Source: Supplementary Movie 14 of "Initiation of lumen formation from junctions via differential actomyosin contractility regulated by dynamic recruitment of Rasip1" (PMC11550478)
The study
The authors use live reporters, photoconversion, drugs and optogenetics in zebrafish embryos to ask how endothelial cells separate cell-cell junctions from the apical (lumen-facing) membrane while the dorsal longitudinal anastomotic vessel (DLAV) forms, and what the GTPase regulator Rasip1 does in this.

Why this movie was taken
It is part of the tests of where and when actomyosin is active during junction remodelling. It films a living, anaesthetised rasip1 ubs28 (null) mutant embryo from about 32 hours post-fertilization by confocal microscopy; a companion movie shows wild type. Green is Cdh5-Venus, the endothelial adherens junction cadherin. Red is Myl9a-GFP, a myosin light chain that reports non-muscle myosin II. Single two-colour panel. The printed clock runs from 0 to 864 s, with about 19 distinct images (roughly 48 s apart, inferred from the clock). No scale bar is visible in the two frames checked.

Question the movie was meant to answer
In the mutant, how do the myosin and Cdh5 signals change over time, along the junctions and in the area they enclose, and is there any relation between the two?

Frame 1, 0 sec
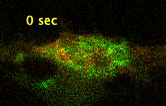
Two endothelial cells in the forming DLAV appear to be sharing a contact patch here, and in this rasip1 mutant Cdh5 has not been cleanly sorted to its rim. The DLAV forms where sprouts from neighbouring intersegmental vessels meet. In other work, Cdh5 first marks a contact spot, which opens into a junctional ring; cadherin leaves the enclosed membrane, which becomes apical and can face a lumen. Myosin II pulling on actin could help move or reshape these junctions, while Rasip1 is known from other endothelial studies to restrain RhoA-driven contractility. The movie asks whether, without Rasip1, myosin and Cdh5 change together along the junctions and inside them.

At the start, Cdh5 forms a broken, patchy outline, strongest at the blunt end of the spindle-shaped contact and along its lower margin, yet much of it still lies across the enclosed area. Myosin is densest at the opposite, tapering end, where it overlaps Cdh5, and weaker patches extend into the interior; a faint myosin signal continues into the cells on both sides. Junctional and presumptive apical membrane are therefore poorly separated. The signal is too noisy to trust single specks, and one time point cannot show whether myosin is moving Cdh5 or merely sharing its location.

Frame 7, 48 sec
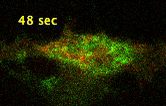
Myosin II is gathering into a compact focus on the lower inner side of the contact. At the start that site held no more myosin than its surroundings; now it holds about 1.7 times as much. The dense patch near the tapering end has meanwhile loosened into a band running toward the focus, and a smaller accumulation remains at the tip. Filaments may be reassembling within tens of seconds, as pulsatile actomyosin does in other tissues, or sliding along the band, though material moving through the focal plane could look similar.

Cdh5 is not enriched at the new focus, so myosin has collected there without a Cdh5 cluster. Cdh5 keeps its broad pattern: strongest at the blunt end, in two strands, and still spread across the enclosed membrane, which has not cleared. Myosin is moderate on the inner of those strands and weaker on the outer one.

The whole contact sits slightly farther toward its blunt end, with both ends displaced together, so this is more likely drift than junction movement. A short myosin-containing projection on the upper margin stands out more clearly, possibly a small protrusion. One interval cannot establish a relation between the two proteins.

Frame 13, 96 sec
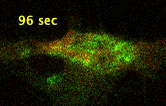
Myosin II is building up at the tapering third of the contact and holding its focus on the lower inner side, where Cdh5 now begins to collect. Myosin has filled the shoulder between the tip and the small projection, so the projection looks like the corner of a broader myosin-rich margin. Local actomyosin assembly, or a protrusion being drawn back in, could produce this. The focus keeps its place after allowing for drift, so some of this myosin lasts at least one interval rather than flickering.

Cdh5 was not enriched at the focus 48 s ago and is now about 1.4 times its surroundings, peaking just outside the myosin, toward the margin. At this one site Cdh5 has therefore followed myosin, which could mean that myosin gathers it, or that both respond to something else. The blunt end shows that high myosin is not required: Cdh5 remains strongest there with only moderate or weak myosin. Both proteins still occupy the enclosed area, so the presumptive apical membrane has not cleared.

Separate Cdh5 patches outside the contact shift the same way, supporting drift as the main cause of its displacement.

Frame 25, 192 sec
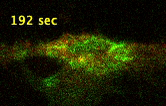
Myosin II is leaving an oval area in the upper interior, so a myosin-rich rim now surrounds it. Myosin inside the oval fell by about a quarter from 96 s, mostly in the first half of the interval. Actomyosin may be thinning on part of the presumptive apical membrane, but a nucleus moving into the focal plane would also exclude it. Cdh5 dimmed there by only about a tenth and still forms a mesh across the oval, so it has not cleared.

The inner lower band strengthened midway and then thinned, leaving one focus that has now lasted about 145 s. Cdh5, which lay just outside it, now coincides with it at about 1.7 times its surroundings. At this site Cdh5 has therefore built up after myosin, although one case cannot show that myosin brought it there.

Toward the tapering end, the upper projection flattened into the margin, consistent with retraction, and a short Cdh5 streak lies within the myosin-rich region. The two Cdh5 strands at the blunt end, separate since the start, stay bright. The contact drifted toward its tapering end without a clear change in length.

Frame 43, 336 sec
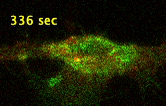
Myosin II holds its focus on the lower inner side of the contact while the actomyosin around it turns over. The focus has now lasted about 290 s, and since 192 s it has slid toward the tapering end by about 6% of the contact's length, relative to the contact as a whole. Cdh5 travels with it, though myosin now extends beyond Cdh5 on its tapering side. The two may be pulled together by cortical flow, or the Cdh5 cluster may be under tension.

Myosin also returned to the upper shoulder, where a small peak re-formed and then blunted. A second focus shared with Cdh5 brightened at the base of the tapering end at 288 s and has weakened again.

At the blunt end, the inner Cdh5 strand has lost more than a quarter of its signal, mostly in the last 100 s, while the outer strand is unchanged. This may be local junction turnover, and it is too early to tell whether it will last.

Cdh5 traces the upper margin more continuously over an interior that is slightly dimmer. The myosin-poor oval persists beneath it, while diffuse myosin fills the lower interior. Cdh5 patches remain in both, so apical clearing is incomplete.

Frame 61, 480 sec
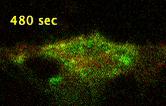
Myosin II is losing its long-lived focus on the lower inner side. The focus stayed bright for about another 100 s, through 432 s, with its myosin and Cdh5 coincident, then faded to a faint remnant. It had lasted about 385 s in all. Cdh5 dimmed there in the same interval, so the two fell together after Cdh5 had joined myosin late. The cluster is probably disassembling, although tilt out of the focal plane could contribute. Its myosin need not have spread inward: the diffuse pool in the lower interior was already present and has not grown overall since 336 s.

Elsewhere the proteins are less coupled. At the blunt end, the inner Cdh5 strand has faded further, while Cdh5 condensed into one bright outer cluster with little myosin. The myosin-rich upper shoulder thinned to a streak shared with Cdh5 along the tapering margin.

The Cdh5 line on the upper margin sharpened midway and then became more diffuse, with a small new peak, perhaps a protrusion. Cdh5 in the dimmer interior below has barely changed: it is neither refilling nor clearing further.

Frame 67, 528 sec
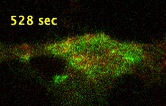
Myosin II at the tapering end is rearranging again while the diffuse pool in the lower interior stays at the level it has had since early in the movie. The myosin streak shared with Cdh5 along the upper shoulder has broadened into a patch reaching across the narrow arm. Some myosin has returned to the upper margin, where the small Cdh5 peak has flattened into a broader edge. Local contraction could flatten it, but so could a protrusion simply collapsing.

At the old lower focus, Cdh5 has brightened again, with myosin mostly along its inner side rather than matching it. Cdh5 can therefore re-accumulate there without a compact myosin focus, and the coupling between the two proteins is loose.

The compact Cdh5 cluster at the blunt end has spread into a short streak, still with little myosin, and the inner strand beside it remains weak. Cdh5 patches also remain across the upper interior, where myosin is low, so low myosin has not been accompanied by full apical clearing. The whole contact and the separate Cdh5 patches moved together toward the blunt end, which is mostly drift.

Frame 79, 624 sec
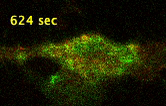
Myosin II is condensing on the upper margin while the diffuse pool in the lower interior persists and thins slightly. Scattered myosin at the crest has gathered into a compact cluster overlapping Cdh5, displaced about as much as the drift, so this is probably local assembly or coalescence at one site. The tapering-end patch did the reverse: it tightened beside Cdh5 midway, then dispersed along the narrow arm.

At the blunt end, the Cdh5 streak spread out, then resolved into an outer cluster, still poor in myosin, and an upper corner where a new myosin cluster overlaps it. The inner Cdh5 strand has not recovered since it began to fade about 290 s ago, so this is a lasting local loss rather than a brief fluctuation.

Cdh5 at the old lower focus has weakened along the margin, with myosin still on its inner side. The myosin-poor oval in the upper interior also remains, about 480 s after it formed, ringed by myosin along the margins and below. Cdh5 patches still cross it, so the interior is partly depleted of myosin but not cleared of cadherin.

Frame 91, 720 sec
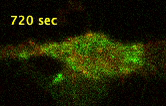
Myosin II keeps its cluster on the upper crest, now for about 100 s, while its overlap with Cdh5 moves between sites elsewhere. The crest cluster drew out and then flattened into a thin cap at the outer edge, with Cdh5 lying farther inside, so the two proteins partly separated there. A new myosin focus has appeared on the lower margin, below the old focus, on a stretch that also carries Cdh5. At the blunt end, myosin weakened at the upper corner and rose at the lower one, probably through local turnover. The outer Cdh5 cluster between them broadened, then re-condensed, again with little myosin, and the inner strand faded a little further.

The medial myosin pool gathered briefly near the centre, then spread out again, without lasting Cdh5 clearance around it. Cdh5 weakened at the old lower focus and still crosses the upper interior. Along the tapering arm Cdh5 now dominates, while myosin is stronger just beyond its tip.

The contact has lengthened by about 5% since 624 s, as its blunt end shifted farther than its tapering end. Stretching is likely, though tilt could contribute. The fine-scale match between myosin and Cdh5 is weaker now than at any earlier time.

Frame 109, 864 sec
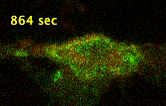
Myosin II is spreading from its crest cluster along the upper margin, and Cdh5 has sharpened into a line beside it. The crest cap lengthened toward the tapering end within about 50 s and remains a band, overlapping the Cdh5 line but reaching slightly farther out, probably as cortical actomyosin at the junction. Both have held for three images. Cdh5 on this margin is now nearly 1.5 times the interior beneath, its clearest separation so far, although an earlier line became diffuse again.

The lower-margin myosin focus lasted through 768 s and was gone by 816 s, while Cdh5 stayed along that margin. The medial myosin now forms two patches on either side of a dimmer centre. The blunt-end Cdh5 cluster remains poor in myosin. Both ends have moved inward since 720 s, shortening the contact by about 5%; contraction is possible, but so is tilt.

Over 864 s, Cdh5 fell by about a quarter in the upper interior and by more than a third on the inner blunt-end strand, while its mean across the contact changed by only about 5%. Cdh5 has thus shifted partly toward the margins, yet the interior still exceeds the flanking cells at least twofold: clearing is partial.

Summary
In the forming DLAV, other work shows endothelial cells turning a contact spot into a Cdh5 ring around apical membrane cleared of cadherin, a step that fails in rasip1 mutants (PMC8380458). In this mutant contact, myosin II kept redistributing over tens of seconds to minutes while Cdh5 cleared only in part. Myosin began densest at the tapering end and formed a focus on the lower inner side by 48 s. Cdh5 collected there from 96 s, the two slid together toward the tapering end, and both faded by 480 s, after about 385 s. From about 144 s myosin stayed low in an oval of the upper interior, while a diffuse pool filled the lower interior almost throughout. Myosin condensed on the upper crest by 624 s and formed a band along that margin by 816–864 s. Cdh5 fell by about a quarter in the upper interior, mostly in the first 290 s, and sharpened on the upper margin from 768 s. It still covered the whole enclosed area at the end.

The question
The movie answers this partly. Myosin changes both along the junction and medially: focus 48–432 s, medial pool almost throughout, crest cluster from 624 s, marginal band at the end. Cdh5 changes more slowly: its mean stays within about 5%, but it shifts partly from the interior to the margins. The two show a modest fine-scale match, weakest at 720 s, with neither consistently leading. At the lower focus Cdh5 joined after myosin, and the two faded together. The exceptions are clear: the outer blunt-end Cdh5 cluster stays poor in myosin, and the neighbouring inner strand faded without a matching myosin loss. Some GFP–Venus bleed-through, noise and focus changes could account for part of the match. In the companion wild type, Cdh5 mostly forms thin junctional lines around a dimmer interior, with myosin both on the junctions and between them. One contact of each kind, differing in shape, cannot show cause or what Rasip1 loss changes.

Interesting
1. At the blunt end the inner Cdh5 strand fades from about 336 s and does not recover, while the outer cluster keeps its signal with little myosin. Cadherin turnover or tension may differ between neighbouring strands. I am fairly sure of the pattern, unsure of the cause. Cdh5 photobleaching recovery, laser cuts and a tension sensor on each strand would test this.

2. Cdh5 built up at the lower focus about 50–100 s after myosin, and the two then moved together. Myosin may gather cadherin, or both may ride one cortical flow. Confidence is moderate for the order, which rests on one site. Faster volumetric imaging and local optogenetic RhoA activation would test whether myosin gathers Cdh5.

3. The upper interior holds a myosin-poor oval that lasts about 720 s and still contains Cdh5. It could be apical membrane with thinned actomyosin, or a nucleus excluding the reporter. I am sure it is there, unsure what it is. A nuclear marker and the apical marker Podxl would decide.

4. A separate Cdh5 patch below the tapering arm persists with little myosin and moves away from the patch on the arm, their spacing along the vessel growing from about a quarter to about 40% of the contact's length. Uniform drift cannot explain that. It may be another junction being remodelled, or a different depth coming into view. Confidence is moderate. Mosaic cell labelling and three-dimensional tracking would decide.

